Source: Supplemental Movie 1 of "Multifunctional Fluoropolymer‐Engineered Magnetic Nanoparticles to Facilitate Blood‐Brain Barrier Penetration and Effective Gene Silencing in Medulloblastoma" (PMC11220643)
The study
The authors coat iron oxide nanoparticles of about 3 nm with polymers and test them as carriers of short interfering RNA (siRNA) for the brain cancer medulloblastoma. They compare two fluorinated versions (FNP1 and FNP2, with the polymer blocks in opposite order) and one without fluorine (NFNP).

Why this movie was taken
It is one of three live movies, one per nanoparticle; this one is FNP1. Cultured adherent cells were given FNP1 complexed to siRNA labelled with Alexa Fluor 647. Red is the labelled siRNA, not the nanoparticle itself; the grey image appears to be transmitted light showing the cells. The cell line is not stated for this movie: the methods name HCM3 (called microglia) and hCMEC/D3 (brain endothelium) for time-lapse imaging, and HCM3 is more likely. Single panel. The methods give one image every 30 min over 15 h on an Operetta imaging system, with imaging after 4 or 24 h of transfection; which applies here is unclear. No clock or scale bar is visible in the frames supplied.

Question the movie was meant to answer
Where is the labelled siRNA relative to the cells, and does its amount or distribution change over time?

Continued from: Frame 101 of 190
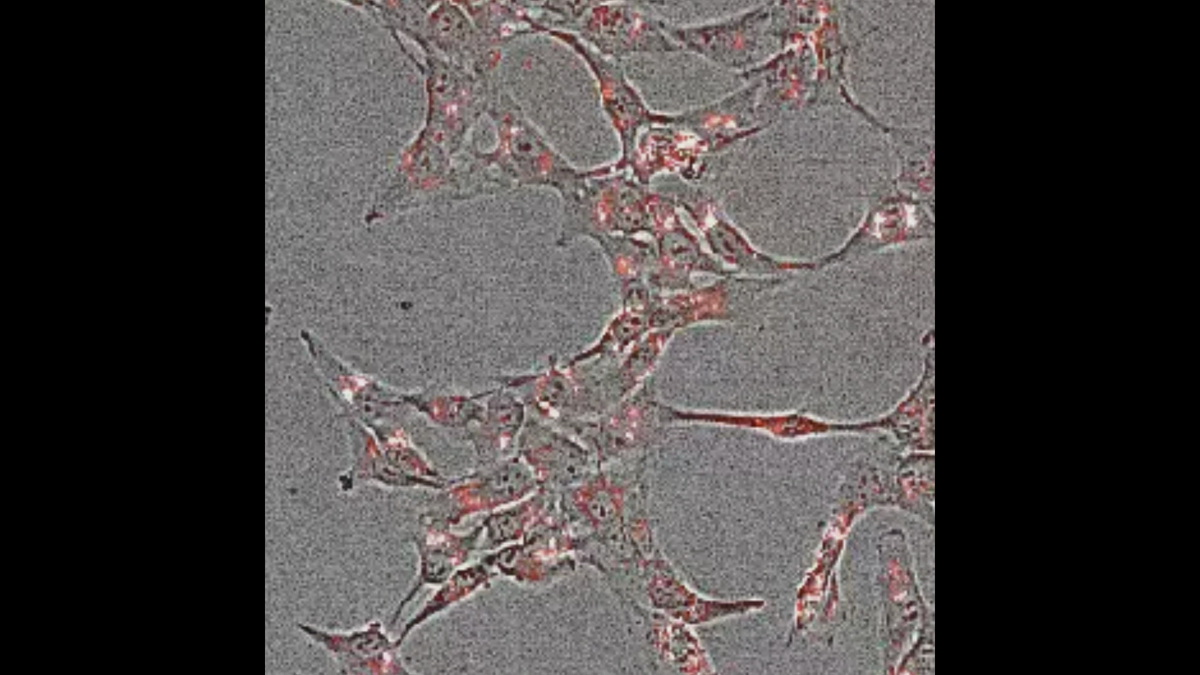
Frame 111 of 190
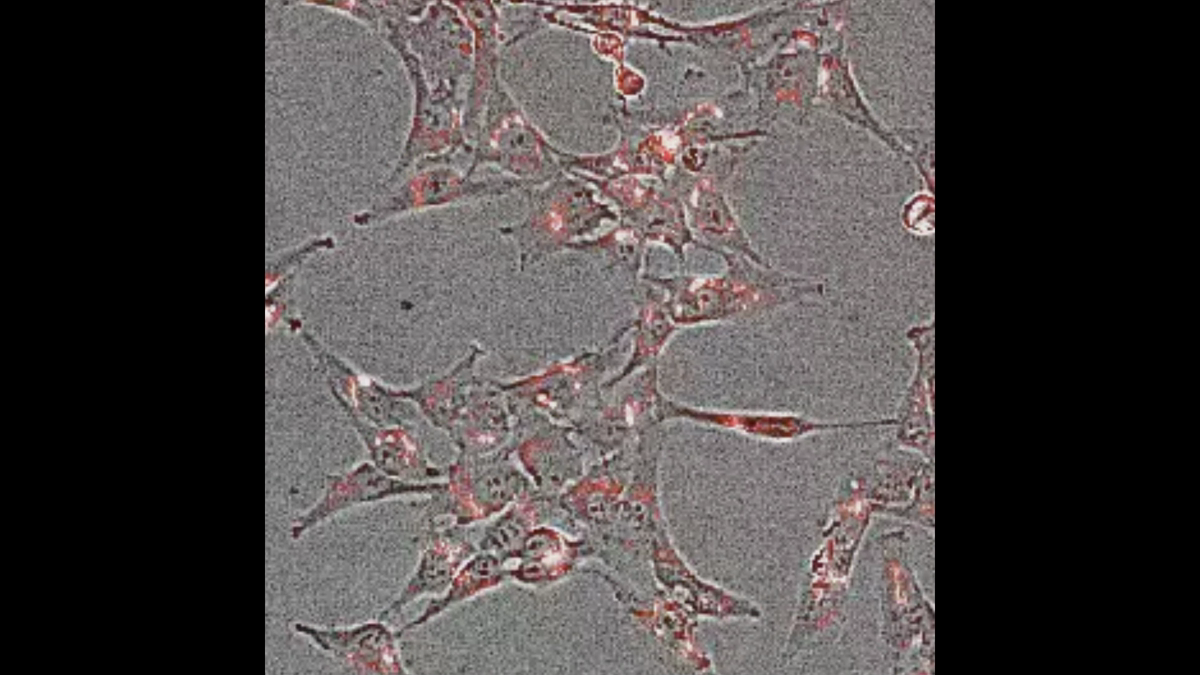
Another round of cell rounding and retraction is under way, and cell division probably accounts for part of it. At the right edge, the labelled flat cell has lost its long process toward the centre, and a refractile sphere crossed by a band now sits at its place. It is probably the same cell entering mitosis, though the band is only suggestive of a metaphase plate. Where a strand ran down to the beaded cell, two small labelled spheres now touch in line above a thin stalk. They may be daughters, but their unequal outlines and the lost strand also fit a retracting, beading cell. In the lower group, another labelled cell has rounded up among its flat neighbours.

The beaded cell now has a bright siRNA clump and a curved labelled arm, which suggests partial respreading. The dark, granular ball beside it is probably the same granule cluster as before, so it is a lasting body, such as an old cell remnant or a granule-filled cell, rather than a fresh fragment.

Labelled siRNA forms clear arcs around several flat cells' nuclei, which supports endosome or lysosome clustering. The nuclei stay largely clear, and loading does not rise further over this interval.

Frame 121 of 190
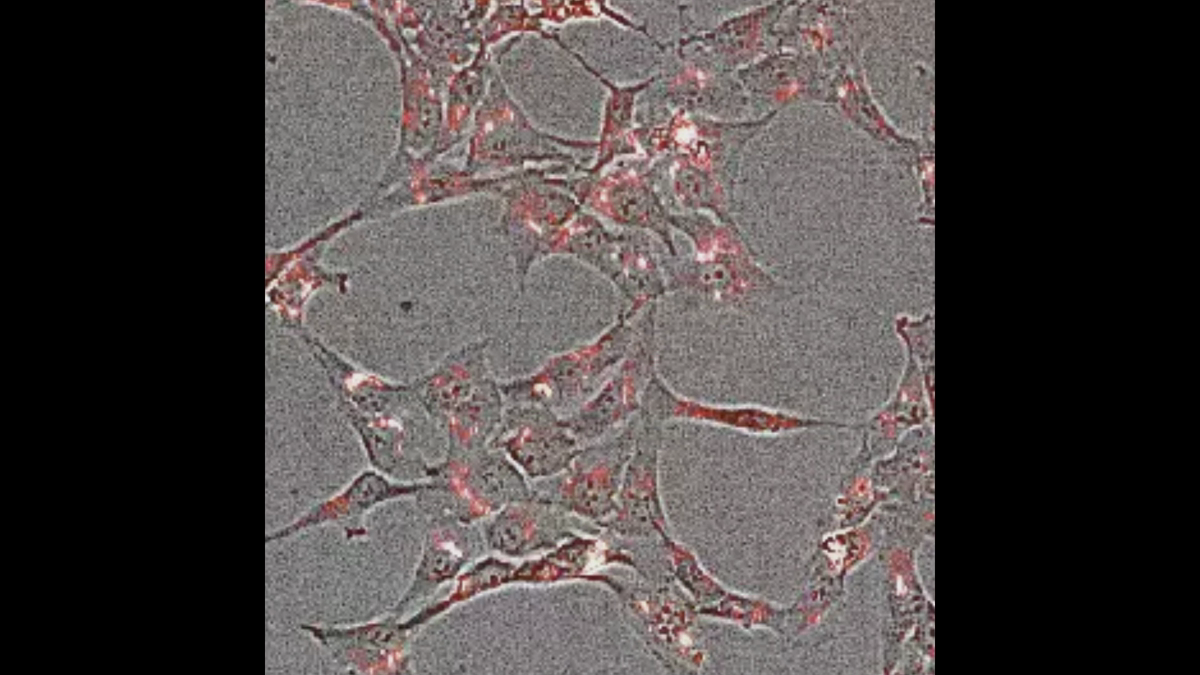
The cells are mostly re-adhering and closing up their network after the last round of rounding. The two small spheres in line have given way to a thick, labelled column that reaches up with forked processes, beside a flat cell that now fills the space to its right. This favours respreading, perhaps by daughters, over the beading retraction I considered, though the second sphere cannot be traced. The banded sphere at the right edge has gone too, leaving only labelled cell margins, so its division stays unproven. The rounded cell in the lower group has also given way to elongated, labelled cells.

In the central group, the clear gaps between cells have closed as the flat cell below them apparently pulled up against its neighbours. The beaded cell keeps its intense siRNA clump but has lost its arm. Dark granules still lie at the clump's edge, so the granular ball has probably stayed in contact with it, though its outline is less distinct.

Labelled siRNA now forms patchy perinuclear clusters in more flat cells, where rounding cannot explain it, and label per cell edges up by roughly a tenth. That fits continued endosomal or lysosomal pooling with modest uptake. Nuclei stay largely clear, and their dark dots are probably nucleoli.

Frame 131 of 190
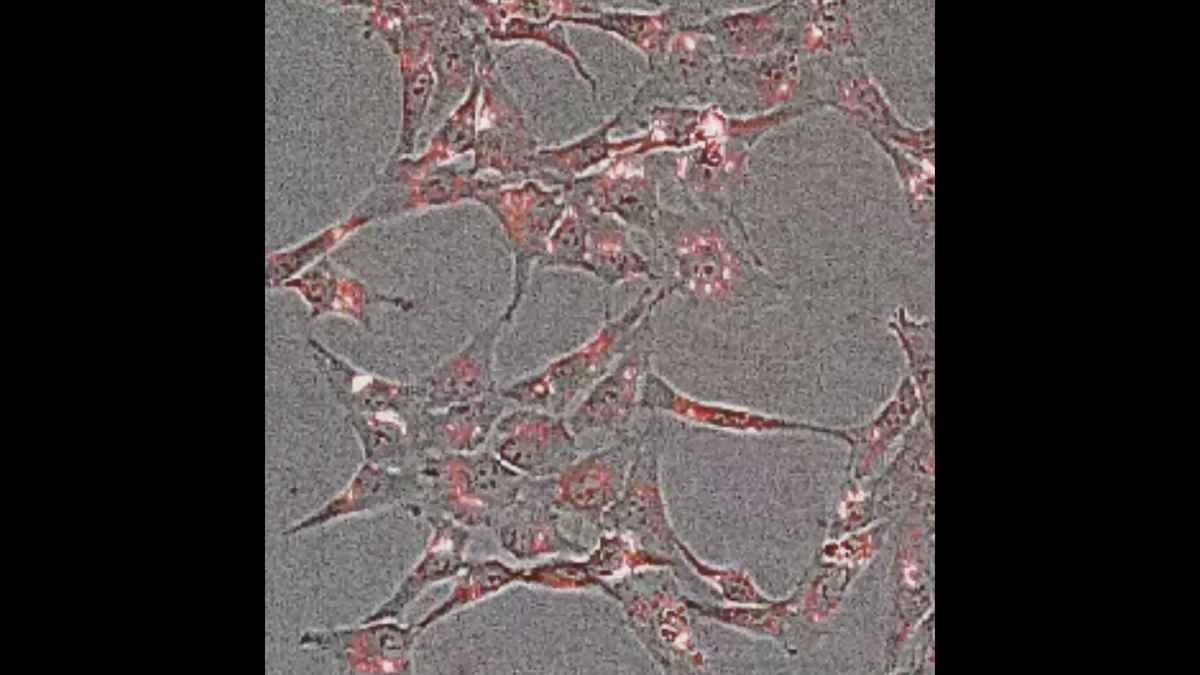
The cells are rewiring their contacts by releasing some processes and extending others, with no clear new rounding. The forked column above the central group has gone. A strand it met now ends freely, while a long, labelled body lies sideways toward the bright clump, so the column probably let go and re-stretched along its neighbours. A thin process now bridges the central and lower groups, presumably by protrusion and adhesion.

The flat cell at the right of the central group now has discrete siRNA spots all around its clear nucleus, where they had mainly bordered one side. Its spread shape makes thickness a poor explanation; motor-driven clustering of endosomes or lysosomes fits, with new uptake possible. A lower central cell shows a similar ring, while the isolated right-hand spindle barely changes.

The intense clump persists with the dark, granular body still beside it, so the two have stayed together through this remodelling. Loading per cell does not rise over this interval, but it remains well above the faint labelling of the first frames.

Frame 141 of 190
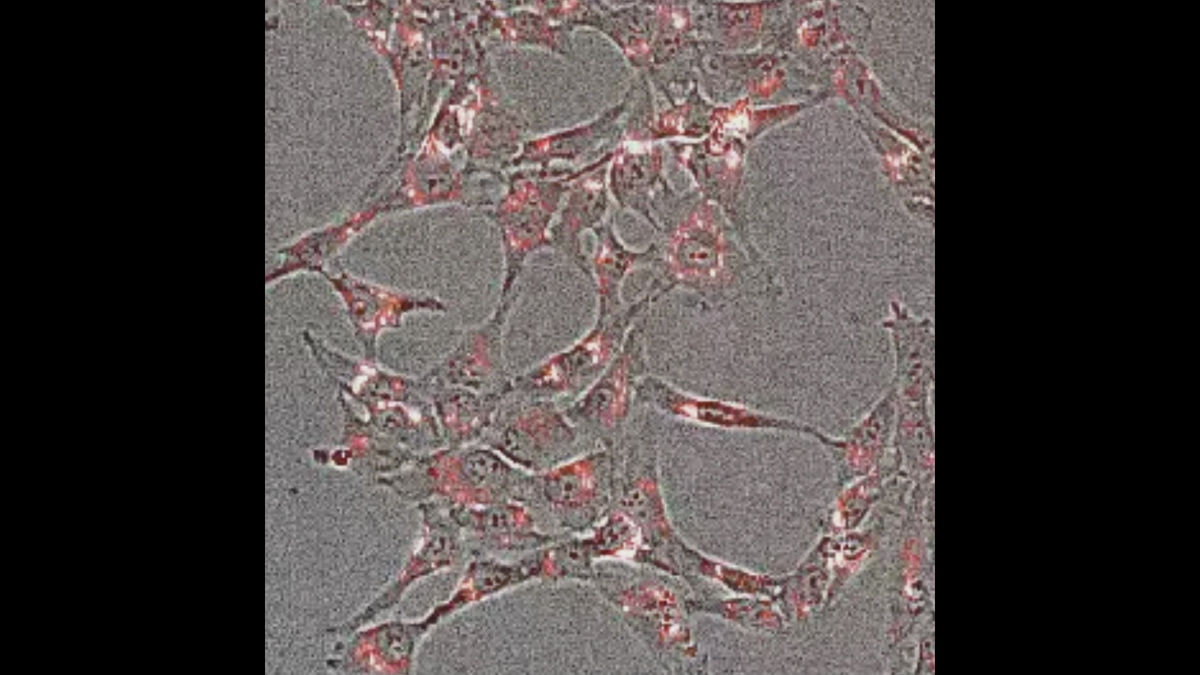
The cells are pulling against one another and trading contacts while their siRNA stays in perinuclear compartments. Rounded clear spaces have opened within the central group, probably where actomyosin tension parted neighbours or thin edges retracted. Because their interiors match bare substrate, gaps seem likelier than swollen vacuoles. The free-ending process above has withdrawn, while the small cell at the left has extended a thick, labelled arm and a second process toward the lower group.

The flat cell beside the central group keeps its siRNA ring around a clear nucleus with dark nucleoli. Persistence through this remodelling makes a passing focus effect less likely and supports retained endosomal or lysosomal cargo. Similar granules now surround more nuclei as cells flatten, so modest uptake is possible, but redistribution would look alike.

At the lower left, a labelled pointed process has gone and dark, compact beads lie near the group's edge; retraction or local cell fragmentation could explain them. The intense clump persists.

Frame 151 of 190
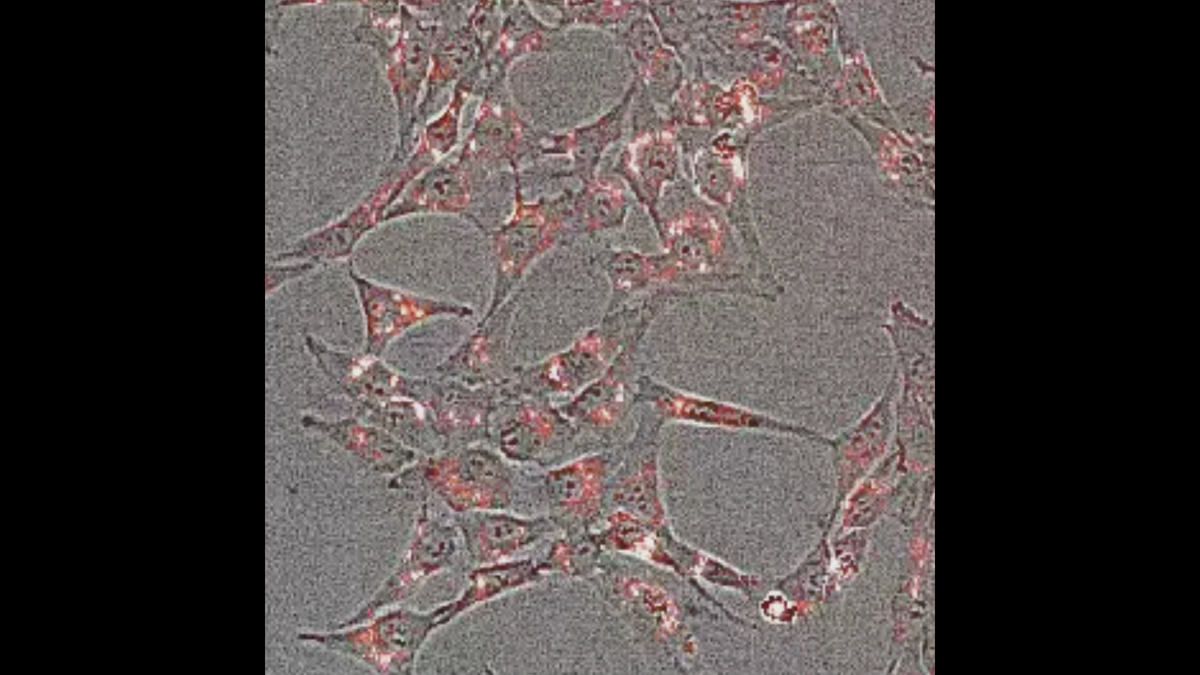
The cells are mostly flattening and re-extending, which shows their siRNA compartments more clearly. In the central group, the thick strand running into the intense clump has gone, and several spread cells now have labelled granules ringing clear nuclei with dark nucleoli. More cells have this pattern than before, supporting perinuclear endosomes or lysosomes as a common destination. Label per cell area has not risen over this interval, so flattening and redistribution, rather than new uptake, probably unmask these rings.

The rounded clear spaces have closed or become one angular opening bordered by cell edges, favouring substrate gaps over vacuoles. The cell beside them has spread a thin, nearly unlabelled sheet into open space, presumably by actin-driven protrusion, while its cargo stays near the nucleus.

At the lower left, a spread cell with a long process occupies the site of the dark beads, weakening my fragmentation suggestion. In the lower right chain, a rounded body has appeared where a labelled cell lay, with dark granules studding its rim around a bright centre. Its knobbly outline fits blebbing, early death or detachment better than the smooth sphere of a mitotic cell, though mitosis is not excluded.

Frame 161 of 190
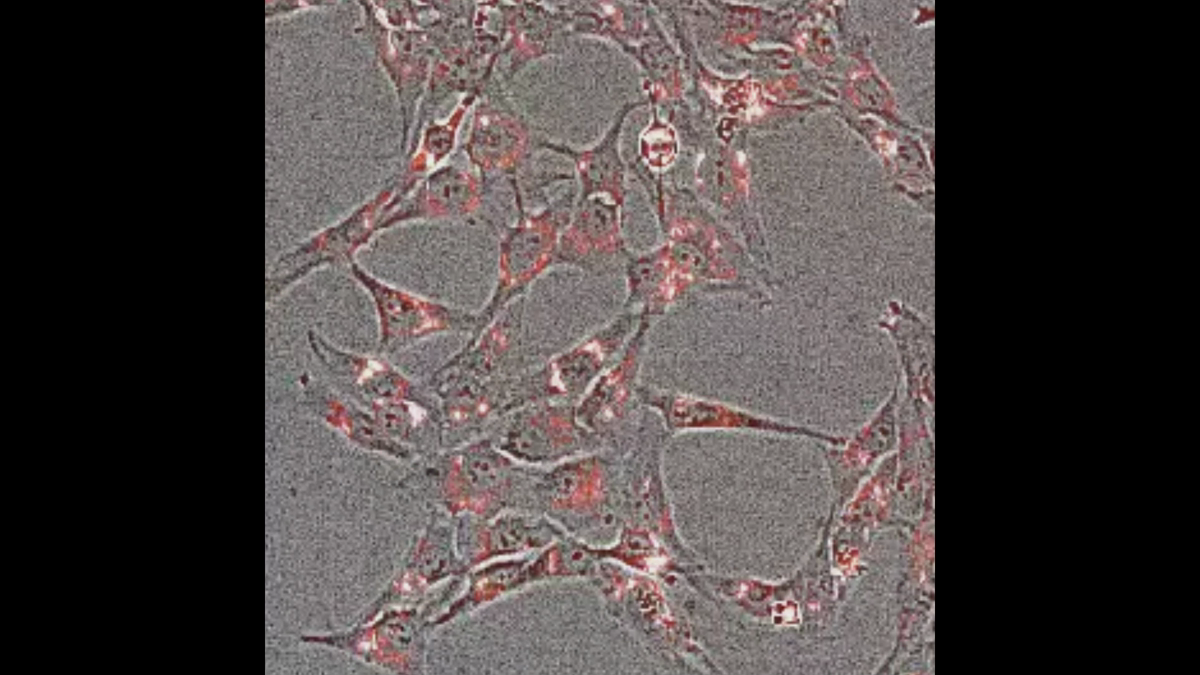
A well-loaded cell has probably entered mitosis. In the upper central group, the flat cell with an siRNA ring around its clear nucleus has been replaced by a refractile sphere held above and below by thin, straight fibres. Cortical actomyosin rounding that leaves retraction fibres fits this shape, and the dark bar across it may be a metaphase plate, though the chromosomes are unlabelled. The sphere's strong signal probably reflects the same vesicles packed into a smaller footprint, so it does not show new uptake.

Nearby, a spread cell now carries siRNA along both sides of its nucleus, and other perinuclear clusters persist, supporting retained endosomal or lysosomal cargo.

The knobbly body in the lower right chain has become angular and slightly smaller, still studded with dark granules and beside spread cells. With no daughter resolved, a dying cell or remnant is now more likely than mitosis. The triangular cell at the left has shortened its long process, presumably by retraction. The intense clump persists, and the dark granular ball again stands out beside it. Loading per cell is nearly level over this interval.

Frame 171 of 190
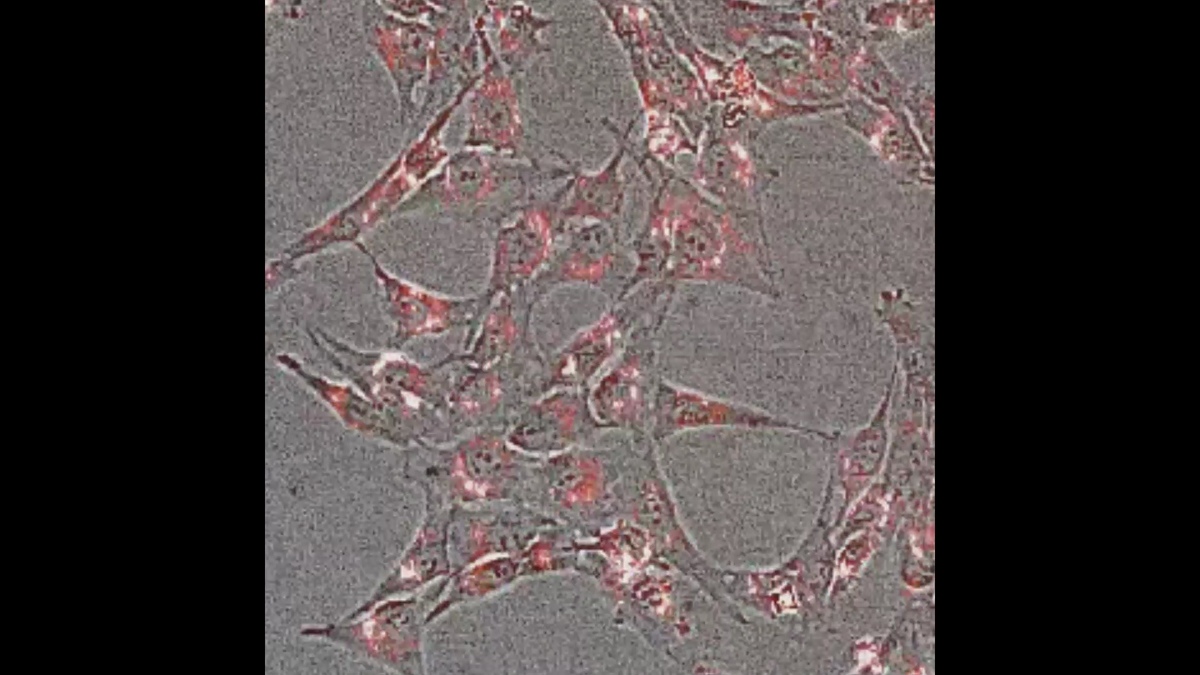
The probable mitotic cell has left its rounded state and reattached, but its division stays unproven. A compact, brightly labelled body now occupies the sphere's place, joined to a long labelled strand above, and the straight fibre below has gone. This fits early respreading after mitosis, with one daughter perhaps hidden in the strand, but one cell relaxing would look similar.

In flat central cells, labelled siRNA is polarised around nuclei. One cell's cargo forms a cap below its nucleus and another keeps an arc along one side, while a third shows a fuller ring. Motor-driven clustering of endosomes or lysosomes near the centrosome probably explains this, without requiring new uptake.

The network keeps remodelling: the lower-left pointed cell has extended a long, dark-tipped process, while the lower chain has lost its long downward strand and become compact and bright, presumably by contraction. The angular labelled body persists with its dark granules, so it is probably not a mitotic cell, though its fate stays open. Nuclei remain largely clear. Loading per cell has levelled off, probably as uptake slows or division dilutes cargo, though the display's upper limit could hide gains in the brightest spots.

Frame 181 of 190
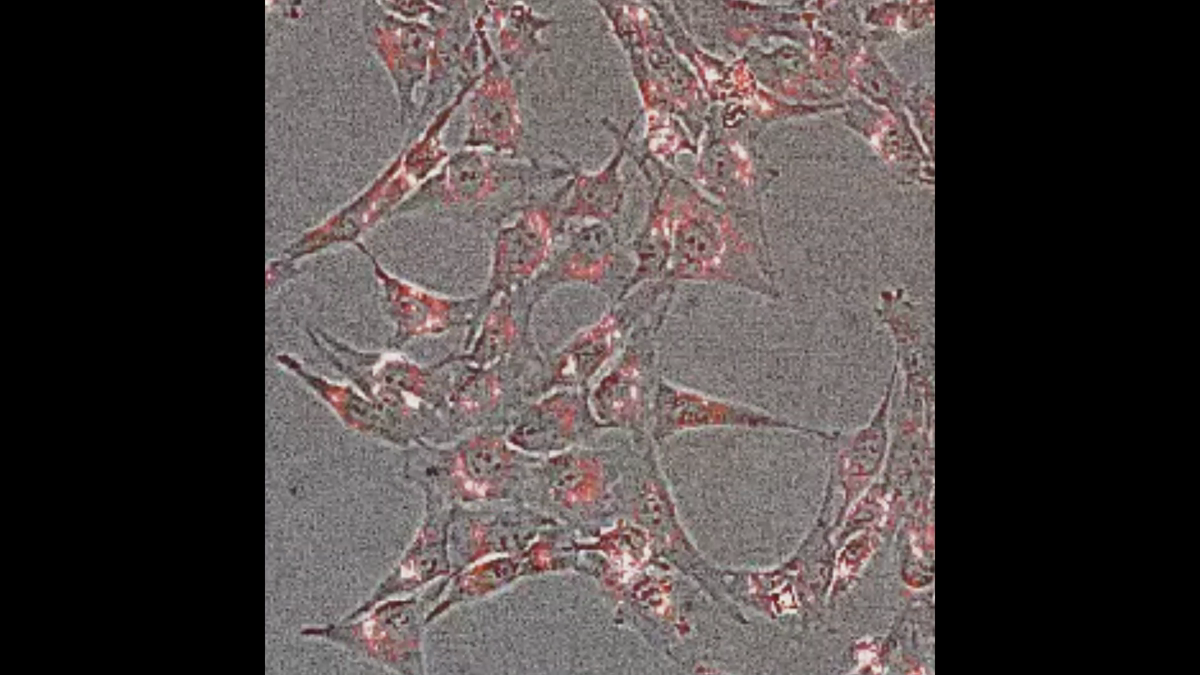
The cells and their labelled siRNA show no change over this interval: every process, cell contact and perinuclear spot matches, including the caps and arcs beside the central nuclei and the compact, bright lower chain. Cells that reshaped in every earlier interval would not all stop at once, and even fine vesicle positions are unchanged, so this is almost certainly one held image, probably the last, rather than arrested motility or trafficking.

It therefore adds no evidence about uptake, and the fates of the compact body left by the probable mitotic cell and of the angular labelled body stay open. The state it holds is one of labelled siRNA retained with the cells, unevenly shared and mostly clustered around largely clear nuclei, as expected for endosomes or lysosomes. Without a compartment marker or a silencing readout, escape into the cytosol remains untested.

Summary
In related carriers, polymer–siRNA complexes bind cells and enter endosomes. The movie holds 18 separate images, ten frames each, with the last held twice as long. At 30 min per image it spans 8.5 h; if it spans 15 h, each step is about 53 min. No clock decides this.

At frame 1 the cells are sparse and mostly faint, except for one bright patch at the edge. Label stays level to frame 21, then rises most steeply over frames 31–101 and nearly levels off by frames 141–171. Meanwhile cell cover about doubles, from roughly 28% to 52% of the field, as the cells spread and divide. Rounding recurs over frames 41–121 and again at 161. Touching sphere pairs at frame 71, one tapering and separating by frames 81–91, support division with cargo aboard. Of three blebbing bodies at frame 91, one has spread and another partly so by frame 101. Labelled granules border or ring more nuclei from frame 101, with caps and arcs by frame 171.

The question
The movie answers this partly. The labelled siRNA is cell-associated and increasingly lies as spots beside or around largely clear nuclei (clearest at frames 101, 141 and 171).

Amount and distribution both change. Displayed label per cell area rises about threefold from frame 1 to frame 171. In evenly toned, spread parts of cells it rises about sixfold, and the share of that area carrying label goes from about 1% to 20%. Cell number, rounding and thickness cannot explain that, so net uptake is the likeliest cause. Open substrate gains only a faint tint. Pooling of dim cargo, focus and display scaling prevent a true measurement.

The early faint signal is different: it follows dark cell edges and bodies. In the FNP2 and NFNP movies the signal also mostly follows dark structures, including debris, and shows no comparable rise. This supports treating much of the first-frame signal here as overlay. It suggests stronger uptake with FNP1, but different fields and display settings prevent a ranking.

The movie cannot prove internalisation, endosomal escape, intact siRNA or silencing. With lipid carriers, only a small fraction of RNA leaves damaged endosomes (PMC12217163).

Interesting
1. Dividing cells appear to pass siRNA to both daughters (frames 61–91, upper right and central pairs). The displayed signal is nearly equal in one pair and about 1.3 to 1 in the other, but roundness distorts it. In HeLa cells, silica-particle endosomes also scatter into both daughters, diluting the payload (PMC8781846). I am fairly confident of division and unsure of the sharing. A chromatin marker and total signal per daughter would test it.

2. The scattered cells become a connected network around open spaces (frames 1–171). Adhesion and contractile tension probably build it, and proliferation or immigration adds cells. The network is clear; its cause and any link to FNP1 are not. Untreated controls, cell tracking and myosin inhibition would separate these.

3. A cluster of dark granules seems to persist among the upper cells from frame 21 onward, and a strongly labelled cell lies against it from frame 91. It could be an old cell remnant being carried or engulfed, or a granule-filled cell; the heavy label beside it may be coincidence. Similar dark clusters appear in the FNP2 movie, so they are not special to FNP1. If these are HMC3 cells, their phagocytosis is reported to be weaker than that of primary microglia (PMC12623408), which makes engulfment less certain. My confidence is low. Confocal imaging with death and lysosome markers, and mixing labelled with unlabelled cells, would distinguish these.

